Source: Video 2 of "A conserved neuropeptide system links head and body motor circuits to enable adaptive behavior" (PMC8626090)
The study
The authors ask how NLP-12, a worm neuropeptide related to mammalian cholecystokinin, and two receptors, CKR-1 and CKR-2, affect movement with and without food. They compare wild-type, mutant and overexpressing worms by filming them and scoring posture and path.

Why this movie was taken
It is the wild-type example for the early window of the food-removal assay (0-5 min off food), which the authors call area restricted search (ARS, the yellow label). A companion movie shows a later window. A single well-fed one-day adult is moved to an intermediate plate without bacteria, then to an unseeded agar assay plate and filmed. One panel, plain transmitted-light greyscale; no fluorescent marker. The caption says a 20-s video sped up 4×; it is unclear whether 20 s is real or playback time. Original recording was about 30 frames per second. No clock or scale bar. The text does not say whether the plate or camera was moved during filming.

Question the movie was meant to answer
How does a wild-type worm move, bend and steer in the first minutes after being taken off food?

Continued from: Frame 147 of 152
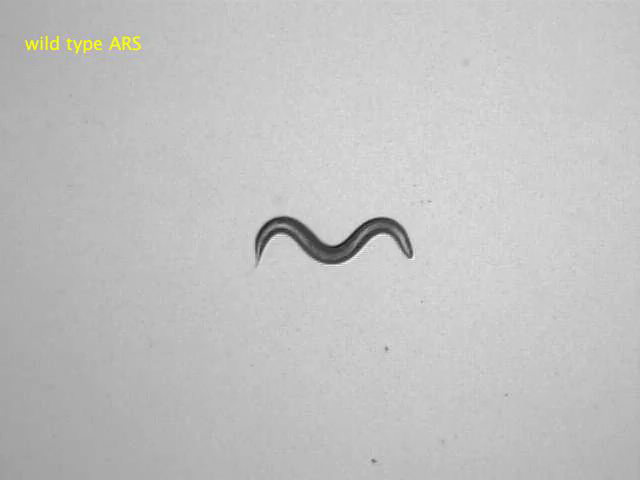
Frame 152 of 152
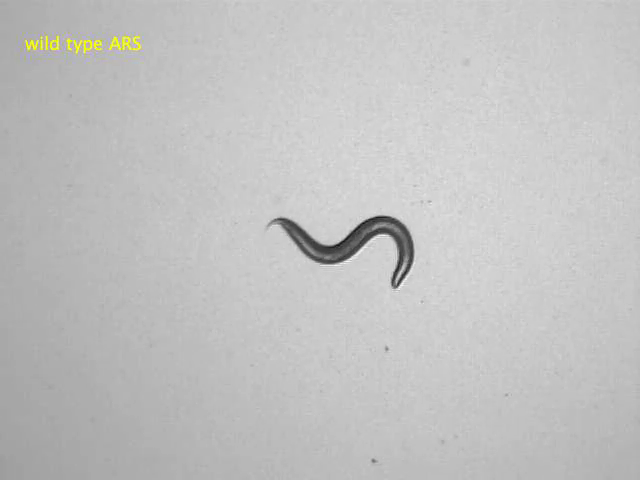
The worm drives its head much deeper into the bend on the side of the recent 30° turn while still crawling forward. Total curvature from neck to nose rises from just over a right angle to roughly 165°, so the nose now points partly back toward the tail. The tip curls inward, partly straightens as the head extends, then curls in again, suggesting fast RMD-driven nose movements on top of sustained one-sided drive, perhaps through SMD.

The anterior and midbody crests stay nearly fixed on the stationary agar while the tail slides almost out of its old bend. The advance of roughly 0.15 body length is therefore real, and B-type relay probably continues.

This could extend the turn or begin a sharper one, but earlier head bends as deep as this opened into ordinary crawling. The head has not closed onto the body as in an omega turn, and the movie ends before the return swing. In other work, losing nlp-12 reduced the turns made without an omega bend, not omega turns themselves (PMC4148232), so a deep head bend like this is where its action might show. No reversal follows the sixth recentring, though the time left is short; the cause of this bend cannot be seen.

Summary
*C. elegans* crawls on its side: head motor neurons set alternating bends and, from other work, B-type motor neurons relay them rearward through body-wall muscle. Throughout the movie, bends formed at the head and stayed nearly fixed on the agar while the body slid through them. The worm made about eight cycles without one backward step of the wave. Each took about 16-21 frames and advanced it about 0.4 body length. At 30 frames per second and 4× speed-up, 152 frames equal about 20 s of real time (0.13 s per frame), giving a normal crawling period of 2-2.8 s.

The worm made no reversal or completed omega turn. With plate or camera shifts removed, it travelled about 3.2 body lengths along a weaving but nearly straight course. Its cycle-averaged axis veered about 30° to one side by frames 59-77 (8-10 s), returned by frames 96-115 (13-15 s), then veered about 40° to the first side by frames 134-150 (18-20 s). At the end, a head bend of about 165° was forming on that side. Six plate or camera movements (about frames 17-19, 45-47, 69-71, 92-94, 122-124 and 145-147) displaced the worm in the image without visibly interrupting crawling.

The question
The movie answers this partly. In this stretch, the wild-type worm crawls forward continuously, passes deep bends from head to tail, and steers by making unequal head bends. Opposing bends can balance (frames 94-113). When they do not, the course shifts gradually (frames 47-66, 71-90 and 124-143). The last head bend is not exceptional: the first (frames 1-5) was deeper, the one at frame 38 equally deep, and both opened into ordinary crawling.

Body bends are deep: they typically turn the body by about 117°, against about 57° in the single dispersal worm of the companion movie. That movie samples the wave much more coarsely, so bend shape can be compared but rate and speed cannot. The *nlp-12*-overexpressing worm on food coils much more tightly than either.

Large reorientations are absent, but in other work wild-type worms made about 16 in the first 5 min off food, about half by omega turns (PMC4148232). One per 19 s on average makes a 20-s clip without any unsurprising. That study also found that losing *nlp-12* reduces turns made without omega bends and leaves omega turns largely intact, so head-bend steering is the relevant behaviour here. Neither NLP-12 release nor receptor activity is visible, so their roles need the mutant comparisons.

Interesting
1. Bend depth varied while rhythm and rearward wave continued: after the first, successive midbody bends ranged from about 87° to 140°, while the period stayed within 16-21 frames. Bend depth and timing may be partly separately controlled. Moderate confidence. Test: track curvature in many worms while imaging or silencing SMD.

2. The nose made quick flicks on top of slower head swings; the clearest reversed within one or two frames without spreading rearward (frames 38-40, 90-94 and 113-115). These are probably foraging movements, still active without food and perhaps driven by RMD; other work links OLQ to their rate and amplitude (PMC3145979). Moderate confidence in the movement, low in its cause. Test: film heads at higher speed and magnification on and off food, with RMD, IL1 or OLQ ablated.

3. No reversal followed the first five recentrings before the next; follow-up after the sixth was too short. The movements may have been too gentle, only the camera may have moved, or the worm may have habituated. Low confidence in any one explanation. Test: deliver calibrated plate movements to wild-type and touch-insensitive *mec-4* worms, with camera-only controls.

